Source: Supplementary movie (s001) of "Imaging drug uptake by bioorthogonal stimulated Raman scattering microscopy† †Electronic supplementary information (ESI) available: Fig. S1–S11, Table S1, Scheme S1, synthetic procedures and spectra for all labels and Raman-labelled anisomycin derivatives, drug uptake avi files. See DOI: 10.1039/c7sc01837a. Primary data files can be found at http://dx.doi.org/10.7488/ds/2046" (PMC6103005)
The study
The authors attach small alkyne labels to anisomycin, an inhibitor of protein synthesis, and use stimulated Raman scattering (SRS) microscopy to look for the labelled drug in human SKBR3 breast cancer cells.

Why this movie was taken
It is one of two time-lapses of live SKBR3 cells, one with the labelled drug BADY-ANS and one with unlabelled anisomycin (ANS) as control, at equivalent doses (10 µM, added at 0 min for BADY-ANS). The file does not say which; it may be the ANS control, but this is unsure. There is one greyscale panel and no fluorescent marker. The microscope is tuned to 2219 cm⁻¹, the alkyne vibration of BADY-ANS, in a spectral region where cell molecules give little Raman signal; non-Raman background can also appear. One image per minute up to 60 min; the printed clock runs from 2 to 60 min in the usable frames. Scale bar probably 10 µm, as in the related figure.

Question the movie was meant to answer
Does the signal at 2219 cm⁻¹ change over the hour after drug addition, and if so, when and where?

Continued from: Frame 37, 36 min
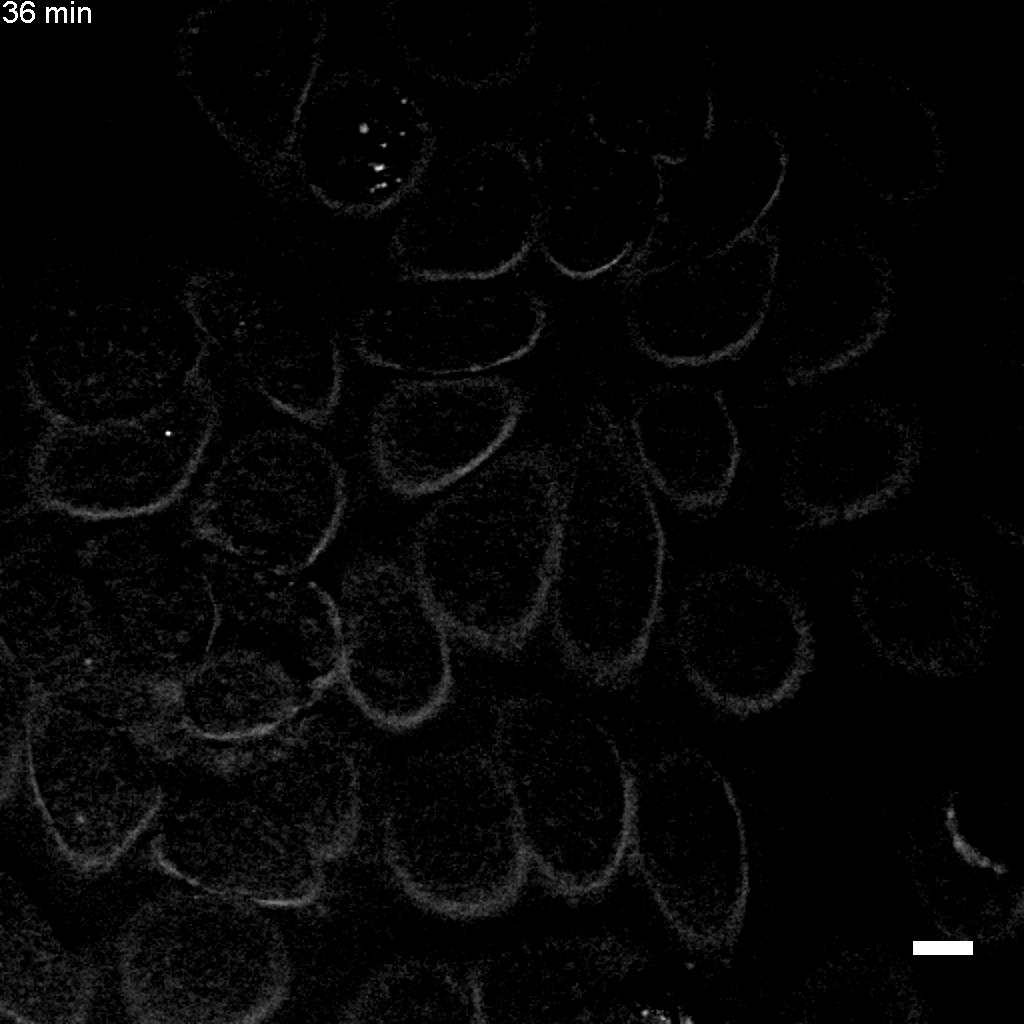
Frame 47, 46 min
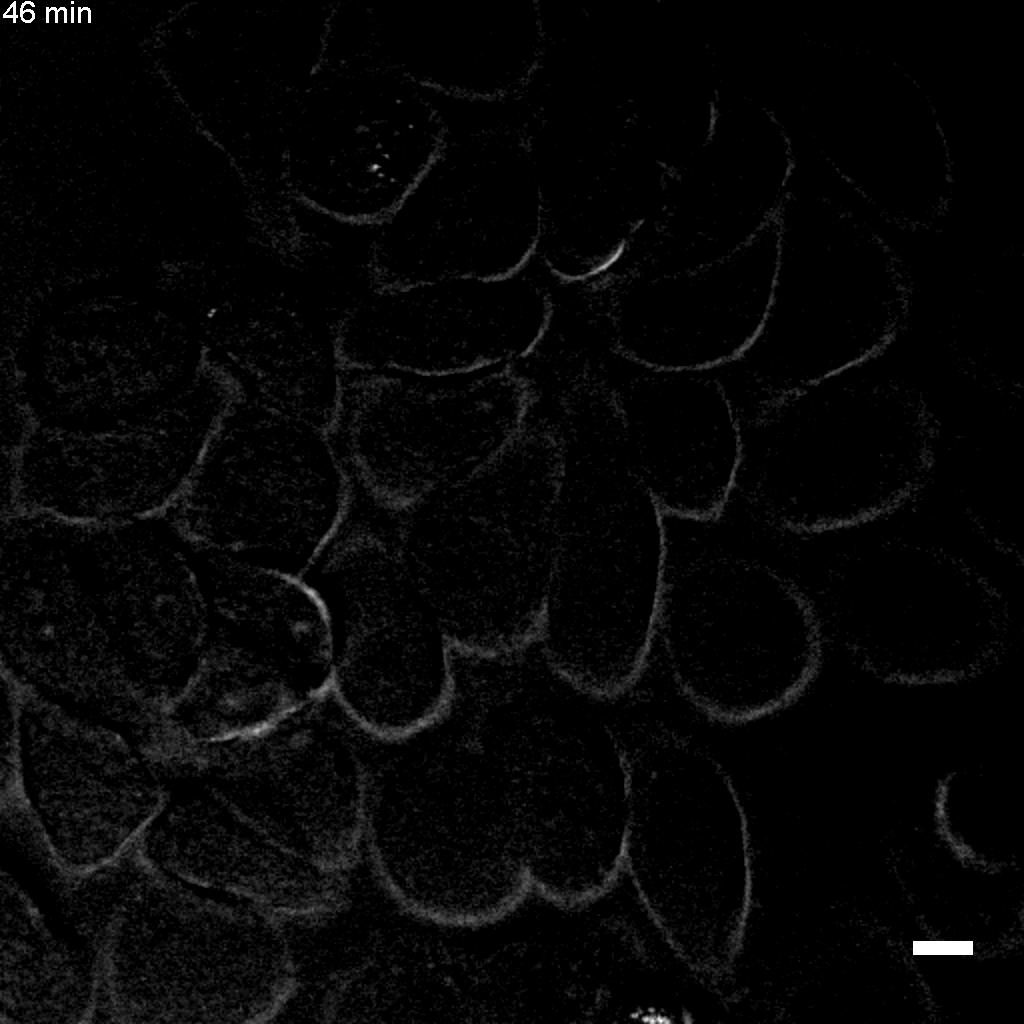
The SKBR3 cells again form an almost continuous sheet, with wide, tightly apposed profiles, and most still show no alkyne build-up inside. This shift is in place by 42 min and then nearly steady, and it probably reflects a section through wider parts of the cells, though some spreading is possible. It further weakens rounding under translation block or laser stress. Two lower central cells lose the line between them but keep a notch at the margin, so fusion need not be invoked.

Several left-hand cells now show faint rounded outlines enclosing a brighter spot, probably nuclei with nucleoli. These nuclei are not clearly darker than the cytoplasm, as ribosome-bound drug would predict. Dense nucleoli could produce non-Raman contrast; drug on pre-ribosomes is a less likely alternative. Nearby contacts brighten too, including the thick one.

The top cell's puncta dim, and the lone left-hand spot is gone after 42 min, consistent with granules leaving focus or moving.

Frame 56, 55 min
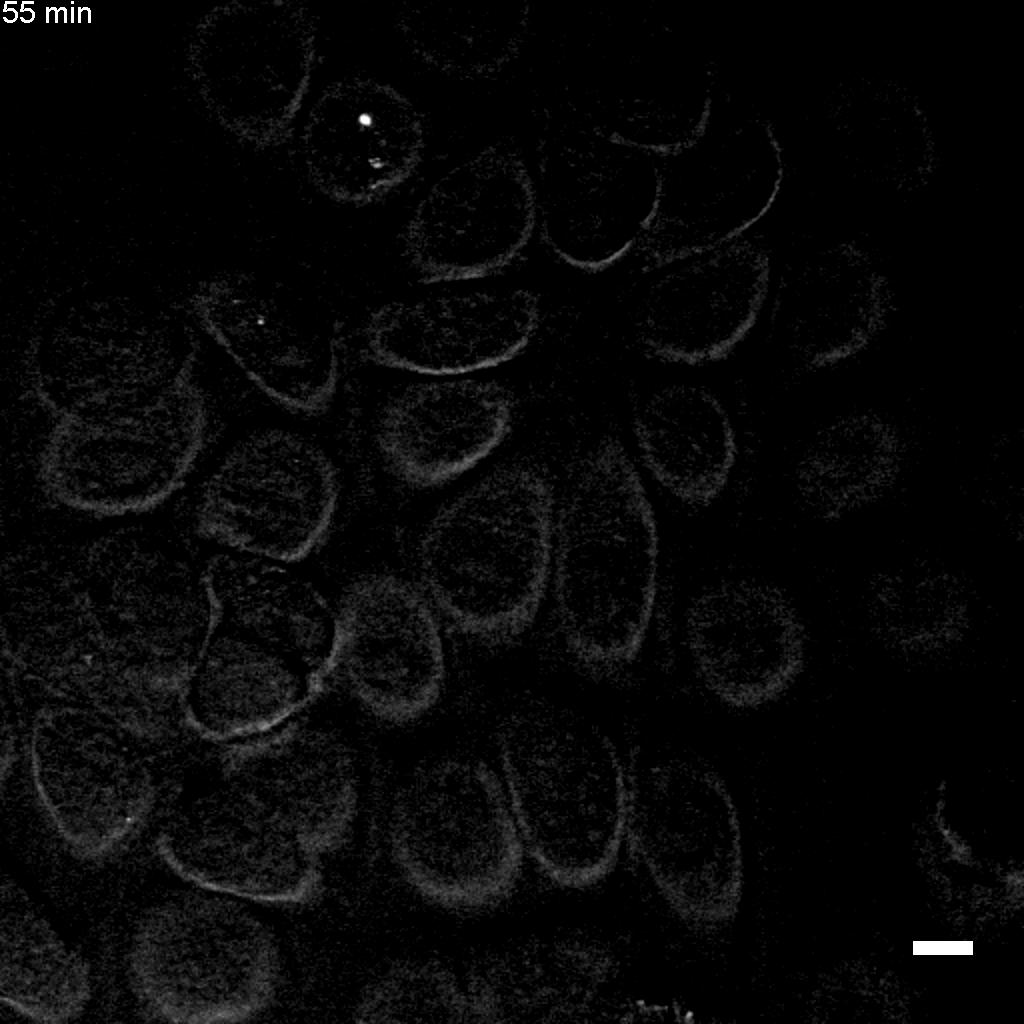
The SKBR3 cells again appear as small, separate domes with grainy interiors, much like the state at 28 min. They narrow quickly from 47 to about 52 min and are smallest at 55. The top cell's bright round body reappears from 50–51 min, about 2 µm from its old place. The lone left-hand spot also comes back, at 48–51 min, and is lost again by 53. Earlier it was likewise seen only at intermediate profile sizes, and the body only at small ones. Objects that return in this order point to a section moving up and down through the cells, now near their tops again. Interior signal that comes and goes with section height, rather than with time since dosing, argues against progressive drug loading.

Several cells do show a broad rim around a darker centre, the pattern expected if drug filled cytoplasm but spared the nucleus. However, some right-hand cells are small filled discs, as caps of sloping domes would be, so surface curvature is likelier, and weak uptake cannot be excluded.

The two lower central cells now have separate margins, supporting apposition rather than fusion. The left-hand cells' nucleolus-like spots are largely lost and the thick contact fades, both consistent with leaving focus.

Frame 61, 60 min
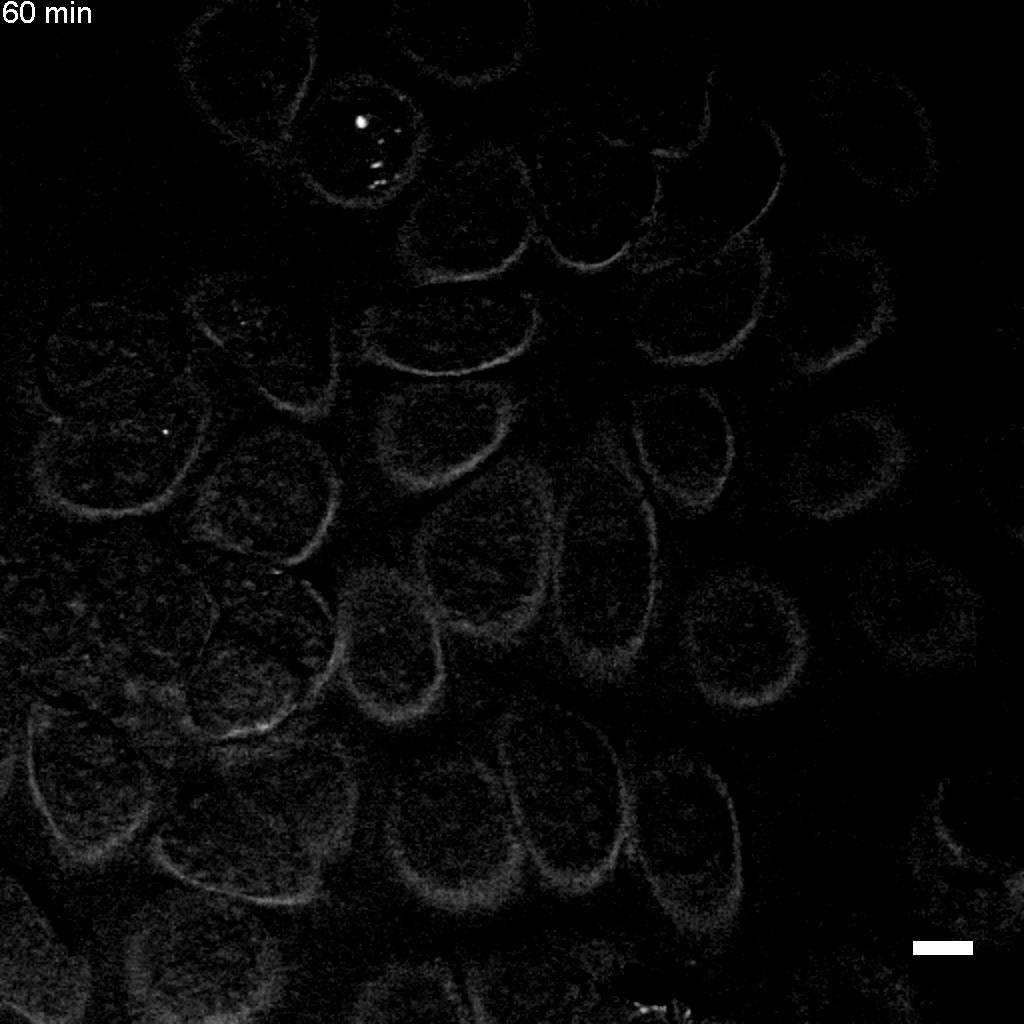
The SKBR3 cells end the hour without convincing drug build-up: interiors remain weakly grainy, and no cytoplasmic signal rises steadily. Profiles broaden slightly and some neighbours meet again, as the section probably moves down the sloping domes. On the right, a filled disc becomes a ring with a darker centre, supporting my reading of such discs as cell caps. Drug excluded from a nucleus could also leave a ring, but here the centre dims without a matching rim gain.

The top cell's round body shrinks slightly, while more puncta appear beside it from 57 min, much as after 35 min. The left-hand cell's lone spot returns at 57 min for the fourth time, in nearly the same place, and brightens as the cells widen. Both fit lipid droplets or granules crossing the focal plane; drug arriving in vesicles would not be expected to vanish and return in step with profile size.

The hour as a whole fits the unlabelled ANS control. In the companion film, cytoplasm begins to brighten at about 12 min around dark nuclei and levels off near 30 min, as BADY-ANS entering the cells should do; nothing like that happens here. Alkyne silence does not mean ribosomes are uninhibited, since unlabelled ANS is invisible at this frequency.

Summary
SKBR3 cells grow as islands of tightly apposed neighbours. Anisomycin is known to enter cells and block elongation on ribosomes, so a retained alkyne-labelled drug should brighten the cytoplasm. Interiors were nearly dark at 2 min. Clefts around the cells brightened at 4–6 min, and interior grain appeared, mainly on the left, from 5 min. By 14 min the clefts were dark and the margins separate. Grain strengthened unevenly to 27 min while profiles became small and rounded. Field-wide drops of about a third followed at 28, 32 and 36 min, with recovery between them, and profiles widened after 31 min. The cells looked like a near-continuous sheet at 42–46 min and separate grainy domes again by about 52 min, widening slightly by 60 min.

One isolated round cell on the right shows the cycle: its radius falls from about 15 µm at 2 min to 9 at 31, returns to 12.5 at 46 and falls to 8 at 55 (bar taken as 10 µm). The kymograph shows the same retreat and return in a lower left cell. The section height through domed cells probably changed, moving margins and signal together. The cells survived as recognisable neighbours, with no obvious blebbing or breakdown.

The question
The signal changes, but no cytoplasmic build-up follows dosing. From 8 min on, interior grain rises when profiles narrow and falls when they widen. Compared at the same profile size, later interiors are only slightly brighter at the wide plane (about 43 against 12 min), and are mostly dimmer or unchanged at intermediate (49 against 20 min) and narrow ones (54 against 29 min), so time since dosing explains little.

The companion film shows what uptake looks like: cytoplasm begins to brighten at about 12 min, roughly triples around dark nuclei, and levels off near 30 min. That film must therefore be BADY-ANS, and this one almost certainly the unlabelled ANS control, though the file itself carries no label. The movie answers its question as a control: 2219 cm⁻¹ background from margins, granules and focus does not mimic drug uptake. Very weak signal could be lost, since much of the field sits at the display's black level.

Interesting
1. One top cell holds clustered puncta from 10 min and a larger round body at about 20–36 and 50–60 min. Lipid droplets or absorbing granules are likely; if this is the ANS control, trapped labelled drug is ruled out. The companion's cells also hold puncta before their cytoplasm brightens, so some granules probably give signal without drug. Moderate confidence in granules, low in their identity. Test with off-resonance imaging (a Raman alkyne signal should vanish), the CH-stretch band for lipid, and lysosome dyes.

2. Profiles narrow, widen and narrow again across the island within the hour. A lone spot in one left-hand cell appears four times, only at intermediate profile sizes, and the top cell's body only at small ones, as fixed objects would in a moving section. Focus drift is therefore likely; reversible volume change or contraction is less so. Fairly high confidence in drift. Repeat with autofocus, z-stacks and a volume dye, with and without drug.

3. Several left-hand cells at 41–46 min show rounded outlines around brighter spots, probably nuclei and nucleoli. Dense nucleoli may give non-Raman contrast without any labelled drug. Low to moderate confidence in the identity. Test with a nucleolar marker, off-resonance subtraction, and matched BADY-ANS, ANS and untreated cells.

